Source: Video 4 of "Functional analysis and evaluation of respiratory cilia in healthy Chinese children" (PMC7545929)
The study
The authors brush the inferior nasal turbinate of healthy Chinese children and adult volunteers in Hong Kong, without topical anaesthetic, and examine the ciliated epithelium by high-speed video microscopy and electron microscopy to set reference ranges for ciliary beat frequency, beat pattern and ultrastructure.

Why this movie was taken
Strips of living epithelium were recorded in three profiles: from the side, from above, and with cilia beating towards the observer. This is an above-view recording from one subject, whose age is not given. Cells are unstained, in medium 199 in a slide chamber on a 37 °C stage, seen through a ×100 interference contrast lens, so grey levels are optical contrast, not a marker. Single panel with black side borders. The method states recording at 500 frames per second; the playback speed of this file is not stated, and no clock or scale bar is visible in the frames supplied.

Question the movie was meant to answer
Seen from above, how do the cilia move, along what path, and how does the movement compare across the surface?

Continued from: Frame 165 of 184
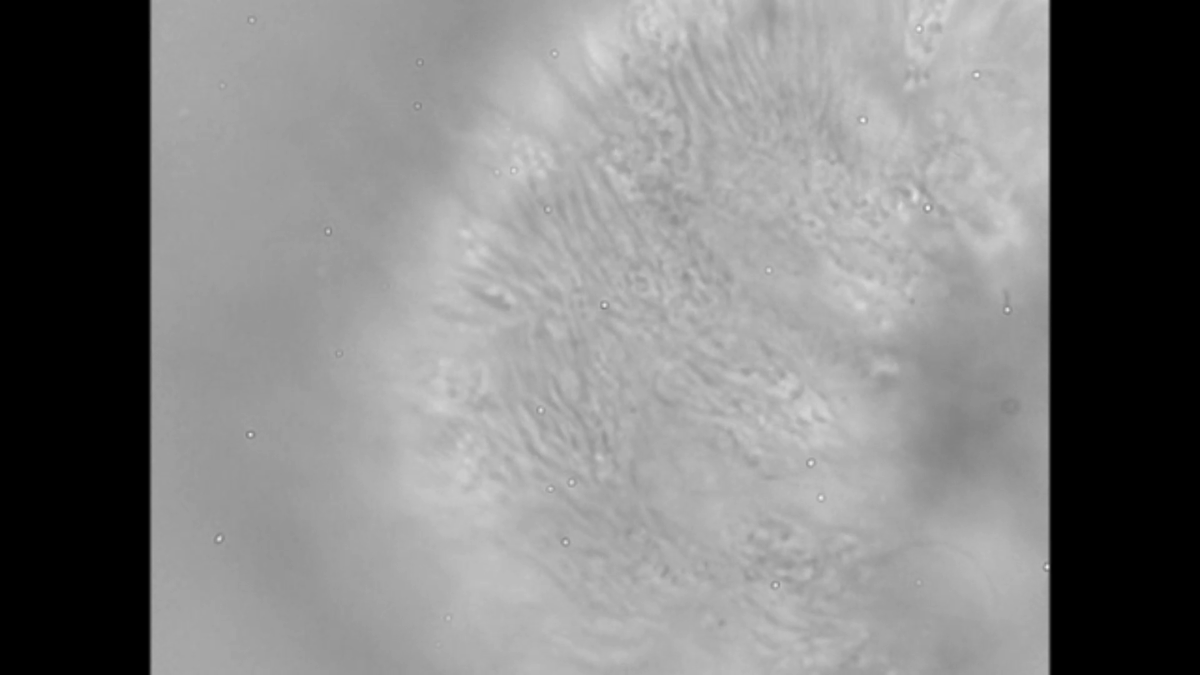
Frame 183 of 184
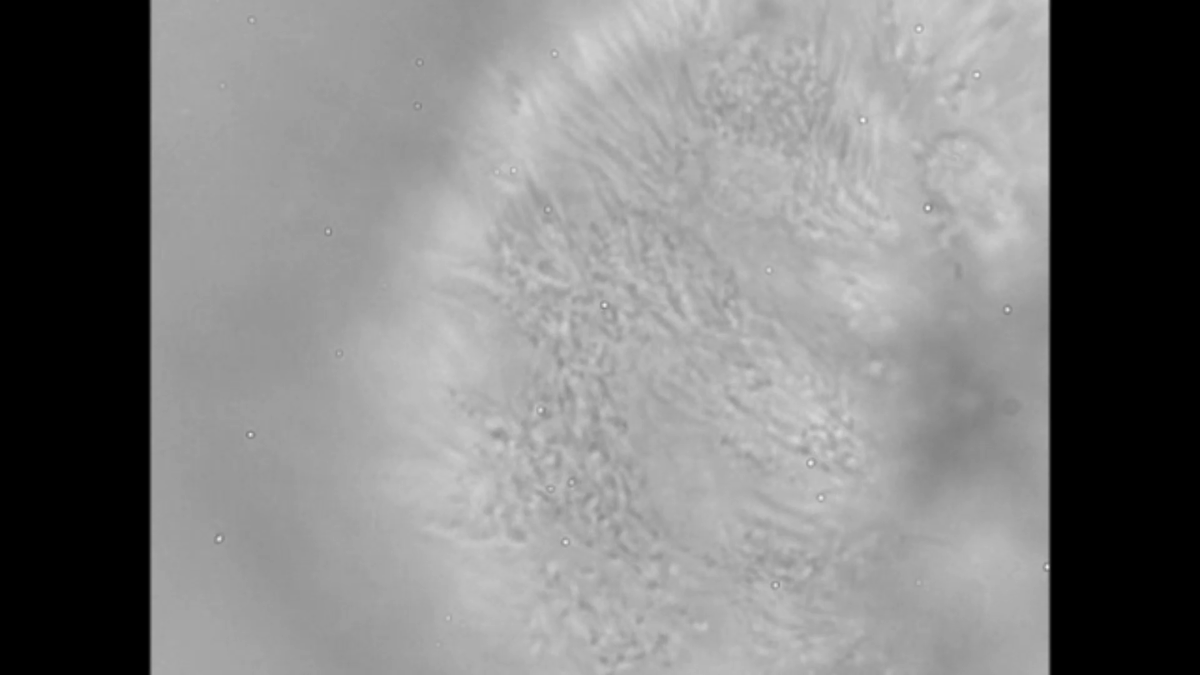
The cilia are still beating in all focused tufts as the movie closes. The rounded upper tuft completed its rimward swing near frame 167, its fourth in this movie, and now leans as slanting shafts. The four swings are 38, 39 and 43 new images apart, about 12–13 Hz if each is one camera frame. Its neighbour near the top edge has moved slowly inward and become stippled, and the left-hand band has gone from parallel shafts to end-on stipple as its cilia also creep inward.

Over the last six or so frames, separate stippled patches on the left merge into one nearly continuous band, and the top tuft's dots sharpen. Two end-on zones now lie on either side of a leaning one, as expected if a metachronal wave spaces the phases.

The rounded cell and the lower smooth patch persist. Repeated quick swings and slow returns along the same axis, with little sideways motion in most focused tufts, show a shared back-and-forth sweep at tuft level. The quick rimward phase is probably the effective stroke. No single tip was traced, so small loops cannot be excluded.

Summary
Multiciliated nasal cells beat throughout this recording. Dynein-driven sliding is known to power such bending; the movie shows only the resulting movement. The file repeats about one image in five, and frames 1–3 are in effect one image, leaving about 146 distinct images. The rounded upper tuft swings quickly toward the fringed rim near frames 17, 65, 114 and 167, lies leaning and nearly still, then creeps back through an end-on posture. Its neighbour near the top edge swings near 45, 91 and 142, almost half a cycle out of step. The left-hand band swings near 21–29, 80 and 135–141.

One cycle takes about 37–43 distinct images in the upper tufts and 45–48 in the left band. If each is one camera frame at 500 per second, that is about 12–13.5 Hz and 10–11 Hz, within the normal 10–15 Hz (PMC8471803). The movie would then last about 0.29 s and cover three to four beats. The rate rests on the stated recording speed, because this file has no clock.

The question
The movie answers much of it. Cilia move back and forth along a shared axis in each tuft. In the main tufts, sideways motion is only about 0.1–0.3 of motion along the axis, as expected for planar beating, which is known in human respiratory cilia (PMC3555703). The steep shafts seen in the left band near frames 17, 75 and 131 recur just before the rimward swing, so they belong to the beat. Single tips were not traced, so small loops remain possible. The quicker rimward phase is probably the effective stroke.

Across the surface, tufts differ in phase and slightly in rate. Phase also travels within tufts: stipple spreads from the upper to the lower end of the left band over frames 115–125, and the rimward swing passes down it at 135–141. In the top-edge tuft the swing moves away from the rounded tuft. This supports local metachrony, but no single wave crosses the whole strip.

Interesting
1. In the upper tuft the rimward swing takes about seven distinct images (14 ms at 500 per second), the inward return about twice that, and the shafts barely move while leaning rimward. Fast effective stroke, slowing, then recovery is known from tracked tracheal cilia (PMC6197291). Confidence is moderate, because the cilia change focus between strokes. Bead flow over the same strip would give the pumping direction.

2. The left band beats more slowly than the upper tufts, so their relative phase drifts. Each cell may keep its own rate, with fluid coupling strong enough to order phases only locally. Confidence is moderate for the difference, since only three to four beats were recorded, and low for the cause. Longer recordings with phase maps in normal and more viscous medium would test it.

3. The tuft below the smooth patch looks similar in most frames, but it repeats a small movement about every 38 distinct images (about 13 Hz at 500 per second). It is therefore beating, with less visible motion and a less linear path than its neighbours. Reduced amplitude after brushing damage, a tilted surface or poor focus could each explain this. Confidence is low for the cause. Refocusing there, with a viability dye, would separate them.

